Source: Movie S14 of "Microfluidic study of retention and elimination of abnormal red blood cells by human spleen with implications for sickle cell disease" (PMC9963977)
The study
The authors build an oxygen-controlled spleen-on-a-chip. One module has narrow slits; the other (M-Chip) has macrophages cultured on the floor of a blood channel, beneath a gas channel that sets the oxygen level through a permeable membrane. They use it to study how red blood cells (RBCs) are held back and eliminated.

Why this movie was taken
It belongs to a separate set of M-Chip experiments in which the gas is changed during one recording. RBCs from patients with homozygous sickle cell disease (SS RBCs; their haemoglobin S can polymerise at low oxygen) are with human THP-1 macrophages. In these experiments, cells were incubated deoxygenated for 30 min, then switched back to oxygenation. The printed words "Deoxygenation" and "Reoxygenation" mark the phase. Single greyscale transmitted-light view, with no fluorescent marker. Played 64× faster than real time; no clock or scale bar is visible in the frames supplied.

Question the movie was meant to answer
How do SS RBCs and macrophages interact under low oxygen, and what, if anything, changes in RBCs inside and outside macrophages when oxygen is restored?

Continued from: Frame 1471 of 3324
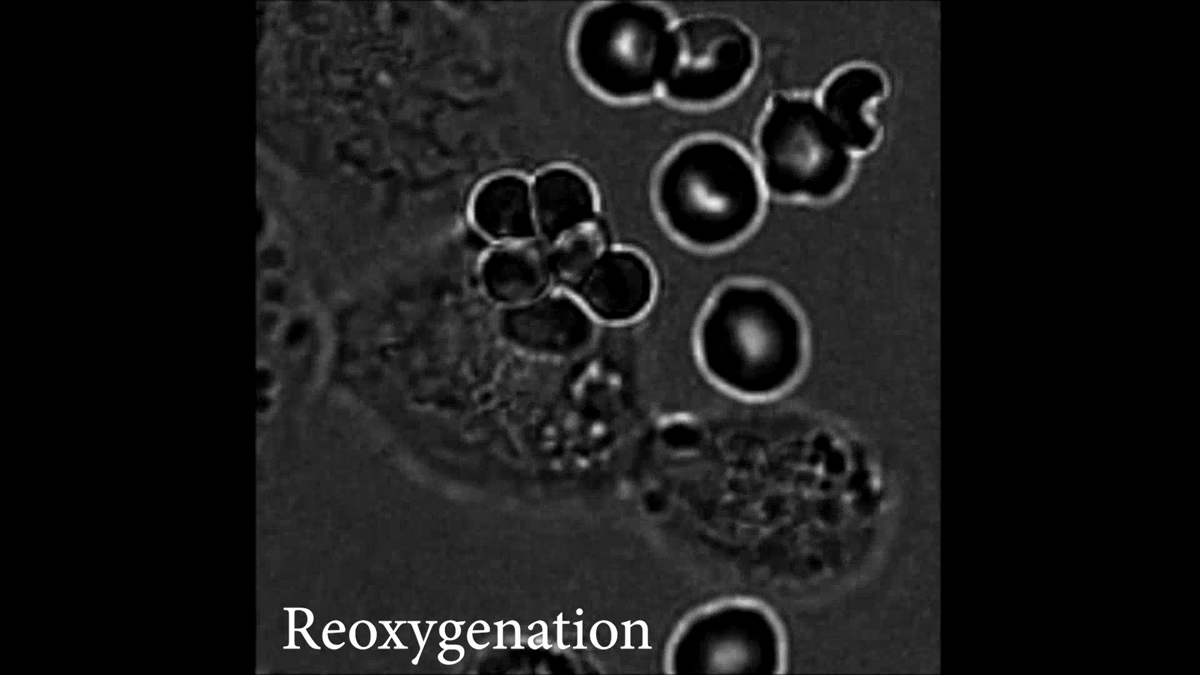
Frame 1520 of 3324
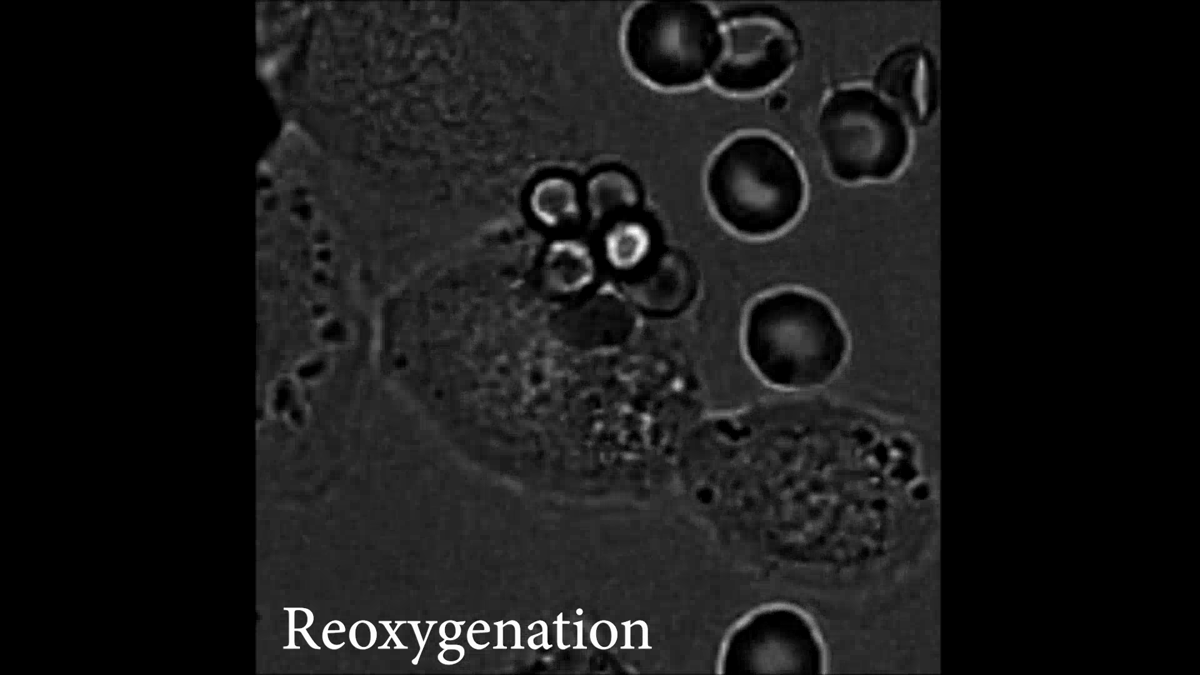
The red cells keep their recovered shapes, and a change of focus after frame 1504 helps to separate those on the macrophage from the one probably inside it. The clustered small cells turn from dark-centred to mostly bright-centred with thick dark rims, while the free discs keep dark interiors. The clustered cells therefore probably sit at a different height, are more spherical, or both, as expected for cells bound to the macrophage's surface. The oval within the macrophage's margin stays dark and soft-edged, without their strong rims. Surrounding cytoplasm would mute its contrast this way, so this supports engulfment but does not prove it.

The flattened border I described between two clustered cells now looks like two rounded outlines, so it may have been optical rather than softening. The scalloped disc separates slightly from its round neighbour, a gap just visible before refocusing, so that contact was loose. Its attached crescent may be filling out, but tilt and focus could explain this. No clustered cell is released.

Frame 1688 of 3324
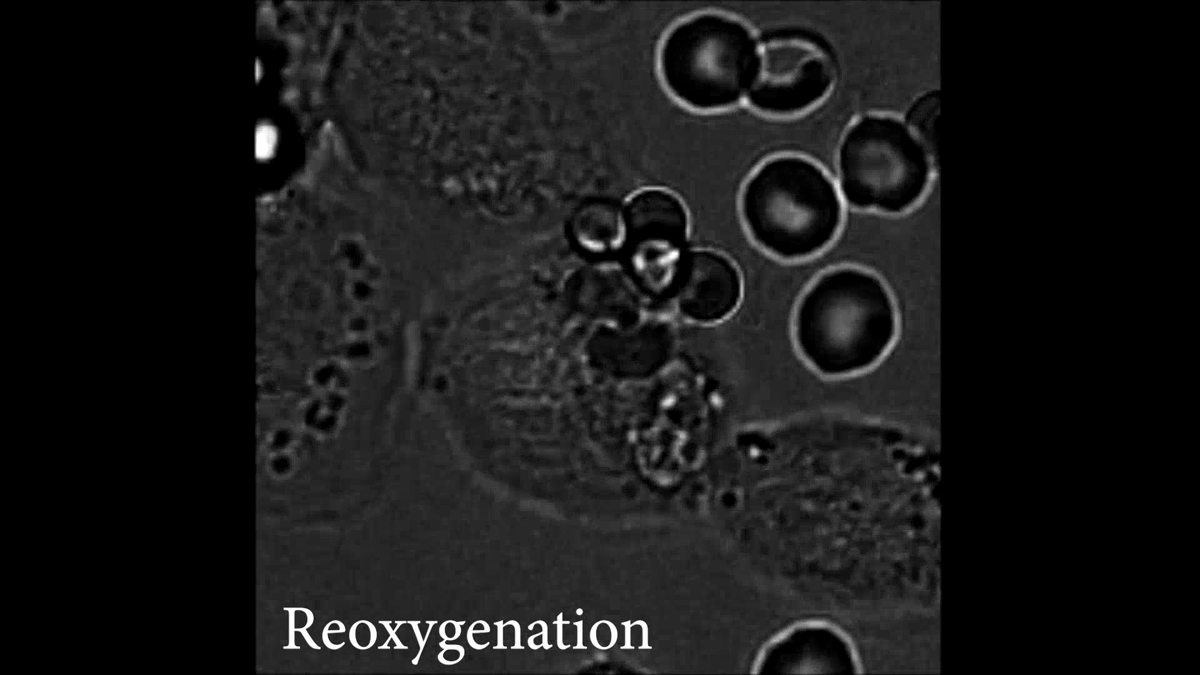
The macrophage now appears to be taking in a second red cell. This is the clustered cell closest to the first oval, and it can be followed back to the red cell that stayed smooth at the start. It has a bright, sharp ring at frame 1520, loses it from about 1540, and is a dark, soft-edged body like that oval by about 1585. It stays muted beside its neighbours when a focus change at 1604 turns them into bright rings, so focus alone is a poor explanation. Enclosure in cytoplasm would lower its contrast this way. Slipping beneath the macrophage or losing haemoglobin could too, and no closing cup is visible. If this is uptake, regaining oxygen does not protect a red cell that is already bound, and obvious sickling was not needed for capture.

The first oval gains a notch but shows no clear digestion. Nearby, vesicles look gathered into a compact group from 1632, perhaps lysosomes or phagosomes, though focus contributes.

The other four clustered cells remain attached. The free discs drift and one touches the scalloped disc, as unbound cells would, while the cupped cell keeps its dimple, so its recovery has stalled.

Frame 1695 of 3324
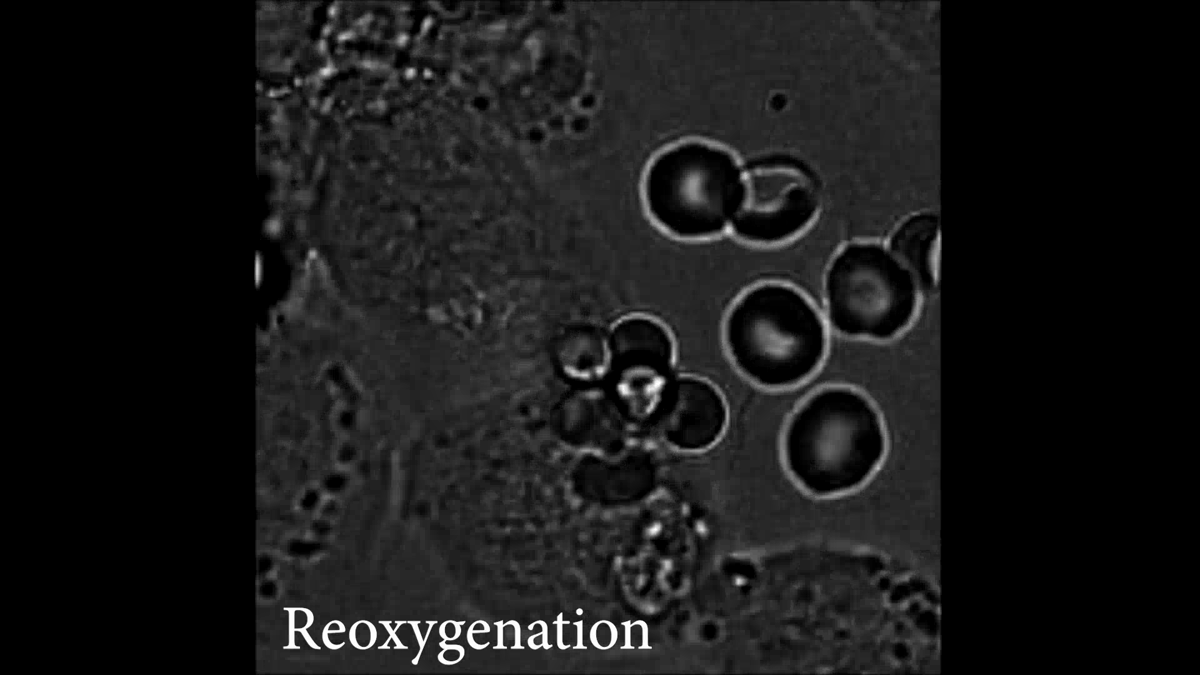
The red cells and macrophages keep the same arrangement. The whole field jumps within two frames, with clustered cells, free discs and macrophages all moving together, so this is a stage shift and not migration. Even the loose discs keep their spacing, so the jump does not test how firmly any cell is attached.

Oxygenated haemoglobin S remains depolymerised as far as shape can show: the discs stay smooth, the scalloped disc still touches its neighbour, and the cupped cell keeps its dimple. The two bodies probably engulfed by the large macrophage stay dark and soft-edged beside its vesicle group, without visible digestion. The small clustered cell nearest the second body has a dimmer rim, but the macrophage vesicles also look altered, so a focus change is more likely than a third uptake.

The shift brings more of the upper macrophage into view, with granular cytoplasm and several dark vesicles of unknown content, but no clearly recognisable engulfed red cell.

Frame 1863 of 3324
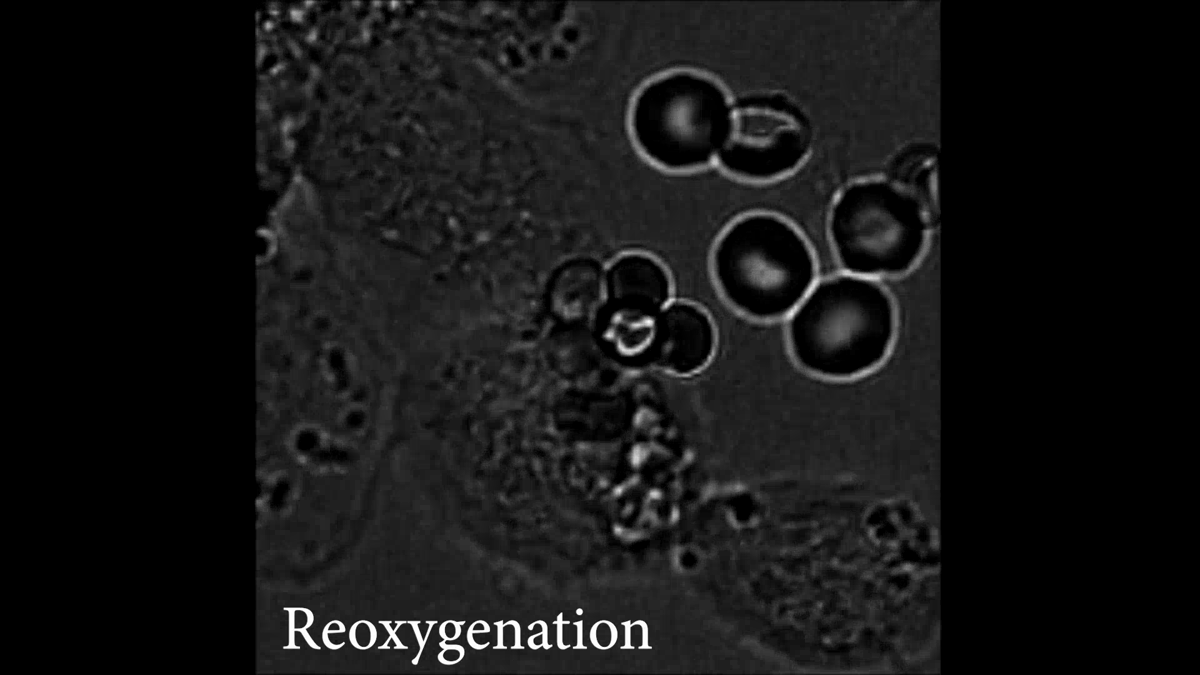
The large macrophage still seems to be processing its two probable captures. The second body fades steadily after frame 1751 until it is barely distinguishable from the cytoplasm, and the first oval turns mottled and loses its clean edge by 1835-1863. The free discs keep crisp rims throughout, so focus alone is a poor explanation. Deeper enclosure or early haemoglobin loss would fit, though thickening cytoplasm over them could too. The compact vesicle group stretches into a column beside the first oval, reaching toward the bound cells. Lysosomes being delivered to phagosomes would look like this, but the vesicles' identity is unknown.

The bound cells pack closer, and the one nearest the second body loses its bright rim. That may be the start of a third uptake, but its contrast has fluctuated.

Away from the macrophage, a loose disc turns, meets two others by 1835, and shares flattened borders with them. Soft, depolymerised red cells conform in this way, whereas stiff sickled ones would resist it. The cupped cell stays cupped.

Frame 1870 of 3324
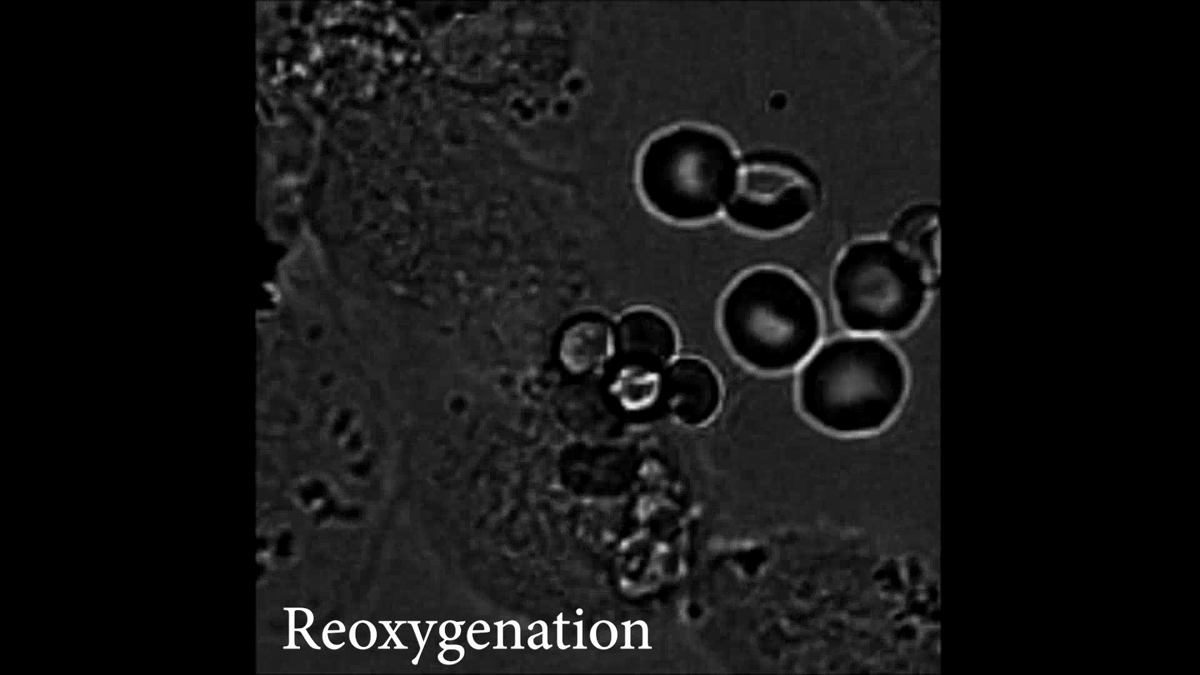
The red cells and macrophages keep their arrangement while the whole field jumps and focus changes, so no migration or new uptake has occurred. The free discs move together and keep their flattened shared borders, as expected if their haemoglobin S stays depolymerised and their membranes soft. The cupped cell still has its dimple.

The refocus does test the previous note. The first oval in the large macrophage regains a dark body and a clearer edge, and the second body is slightly easier to make out as a faint, dark round shape. Part of their earlier fading was therefore optical, and I should withdraw it as a sign of haemoglobin loss. Both remain much more muted than the free discs, which still fits enclosure in cytoplasm.

The bound cell nearest the second body brightens inside a sharp dark rim, so its earlier dimming was not good evidence for a third uptake. The vesicle column still lies beside the first oval, without visible fusion or digestion.

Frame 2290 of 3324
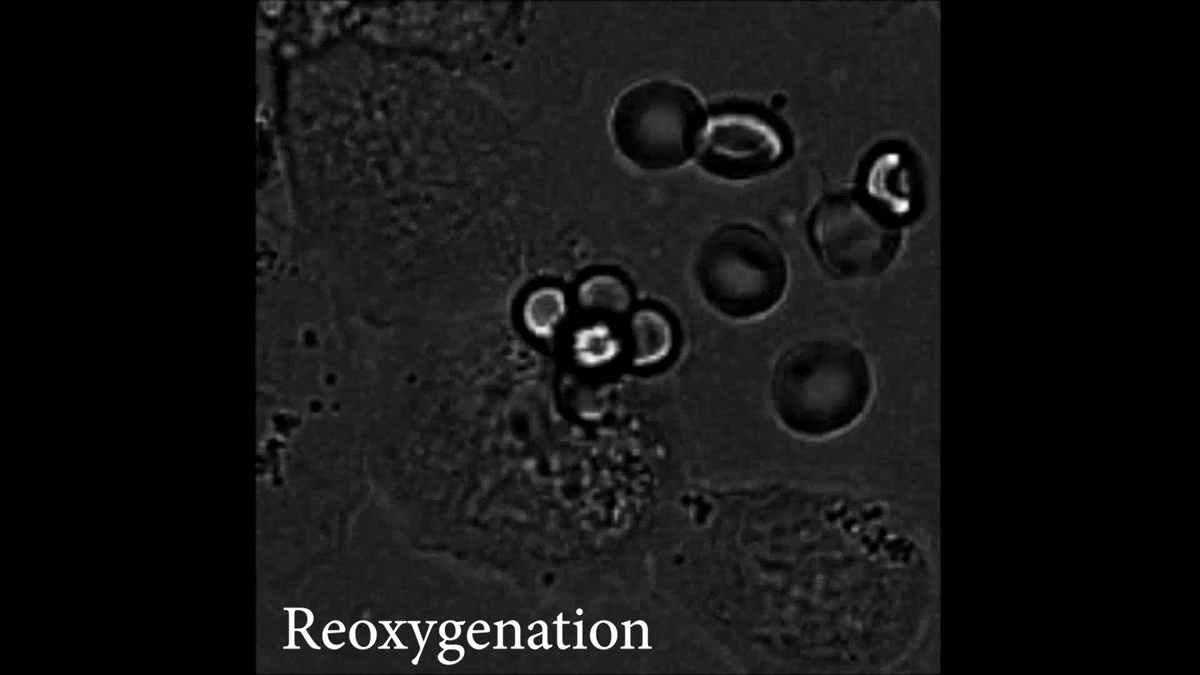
The large macrophage seems to be rearranging its captured red cells. From about frame 1909 the second body shifts around the central bound cell, and by 2017 it lies between that cell and the vesicle group. From about 1960 the first oval moves away from it, deeper into the macrophage, becomes rounder, and is only a faint patch by 2290. Cytoskeletal transport would fit, or the second body pushing the first aside, though a single dark region separating into two could look similar. The vesicles stay beside both bodies through 2220, but no fusion or digestion is visible, and their scattered look at 2290 coincides with refocusing.

At 2290 the presumed second body has a dark rim like the four bound cells, so it may be only partly enclosed or still on the surface, and I was too confident about that uptake.

Outside, one disc leaves its neighbours by 2010 and its flattened borders round up, as expected for a soft, elastic cell with little polymer. The scalloped disc and its attached crescent remain misshapen, suggesting lasting membrane change. No bound cell is released after prolonged reoxygenation.

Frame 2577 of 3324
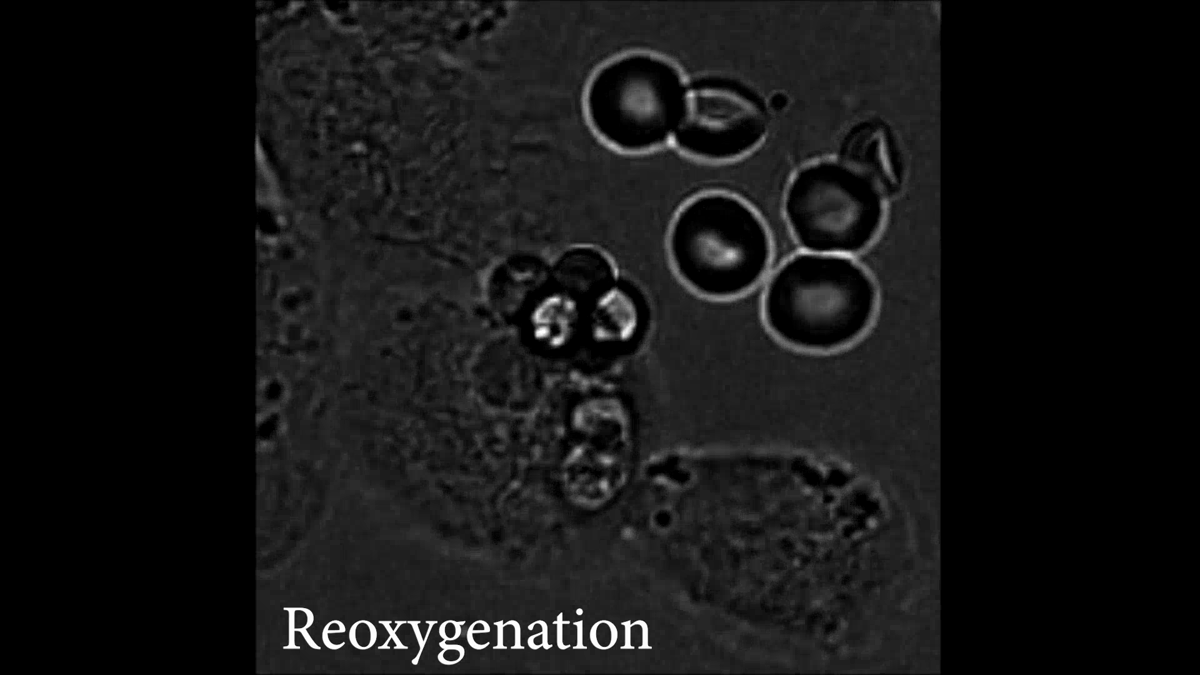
The first captured red cell loses most of its darkness, although oxygen has been back for some time. Refocusing shows it again as a dark, round body near frame 2300, so its near disappearance at 2290 was focus. It then pales until by about 2420 it barely differs from the cytoplasm, and remains faint. The free discs keep steady rims from 2300 onward, so focus is a poor explanation for this second fading. Haemoglobin loss during digestion would fit, but so would deeper enclosure, thinning or turning, and the body has not broken up. Beside it, the vesicle column now has a smooth outline around mottled contents, possibly a large vacuole or phagosome.

The bound cell nearest the free discs is dark at frame 2338, then brightens steadily inside a thick dark rim until it resembles its central neighbour. It is probably rounding up, tilting or being lifted by the macrophage. The bound cell farthest from the discs grows mottled and loses its bright edge after about 2500, perhaps through partial enclosure. The presumed second body fades below the central cell, but slipping beneath it would look the same.

One loose disc drifts against two others and flattens where it meets the scalloped one, consistent with little remaining polymer. The two cupped cells stay misshapen.

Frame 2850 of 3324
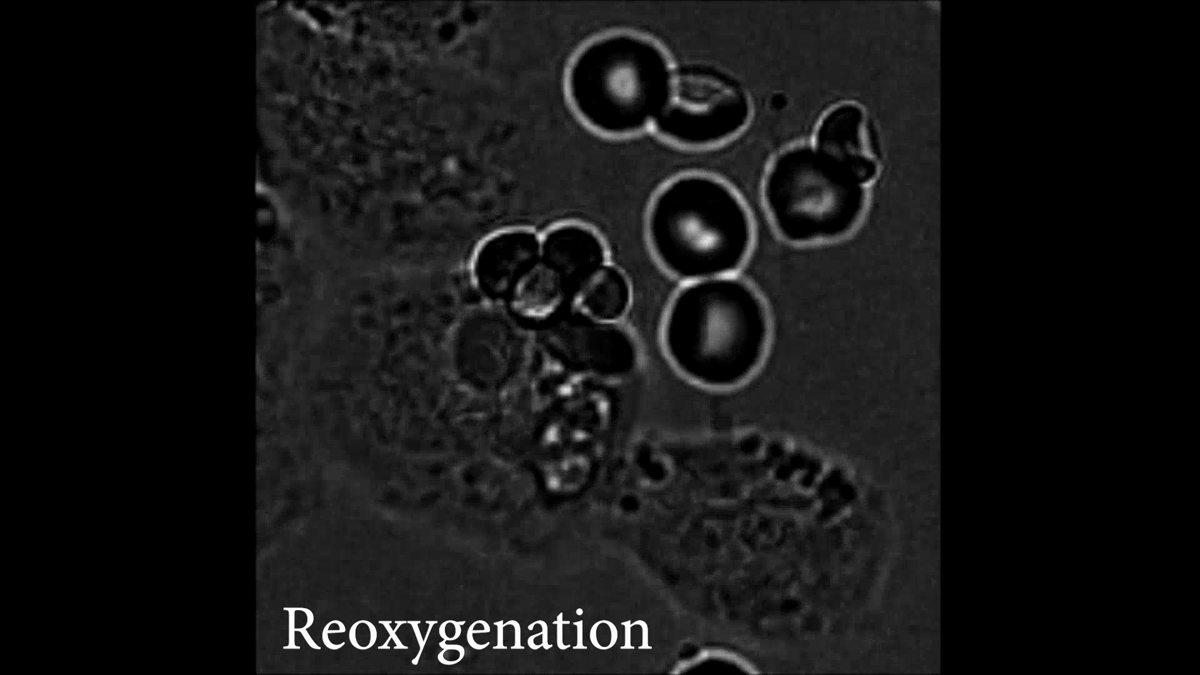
The large macrophage's second captured red cell comes back into view, which strengthens the case for its uptake. From about frame 2590 a dark, soft-edged body emerges below the bound cells, before the focus changes near 2670, and it becomes a broad oval at the macrophage's margin. It lacks the free discs' strong halo, as expected under macrophage membrane or cytoplasm, though a cell lying beneath would look similar. The first oval persists as a faint round body, much paler than the second, and neither has broken up.

Four red cells remain bound. The farthest regains a bright edge with refocusing, so I withdraw its suggested partial enclosure; the one nearest the free discs becomes smaller and thinner-rimmed, so its earlier rounding was probably tilt or height. The vesicle column now looks like separate granules, weakening my single-vacuole idea.

One free disc leaves the scalloped cell by 2668 and pivots around its neighbour, keeping a flattened border: weak contact between soft cells. The two cupped cells, one apparently turned, remain misshapen.

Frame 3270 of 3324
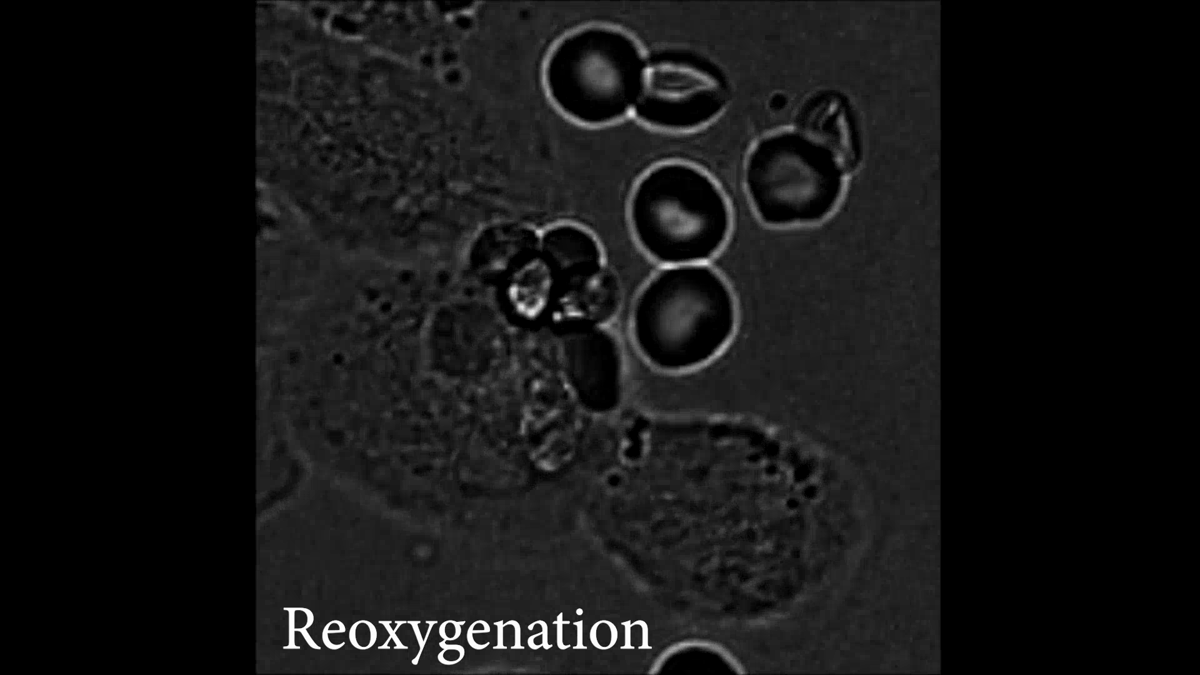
A free, reoxygenated red cell now touches both macrophages without being captured. The lower disc leaves its neighbour by frame 2920, presses against the large macrophage's probable second capture, reaches the compact macrophage by 2990, touches both at 3060-3130, then rejoins its neighbour by 3270. It flattens or stretches at contacts and rounds up afterward, as a soft cell with little polymer should. Brief contact is evidently not enough for binding here. The bound cells probably retain altered surfaces or adhesive bonds formed while sickled, although exposure time and cell-to-cell differences could also matter.

The second body swings round by roughly 60 degrees to lie along the large macrophage's margin, with little change in its size and only slight lengthening. The macrophage probably turns it, whether it is enclosed or held beneath, so squeezing is not needed to explain its tapered look.

The first oval persists and darkens a little again after about 2930. Its earlier fading was therefore not wholly one-way haemoglobin loss, though it stays paler than when first captured.

All four bound cells stay. The one nearest the discs turns mottled, perhaps through membrane folding or partial enclosure; the farthest dims from about 3097, when focus also changes. The two cupped cells remain misshapen.

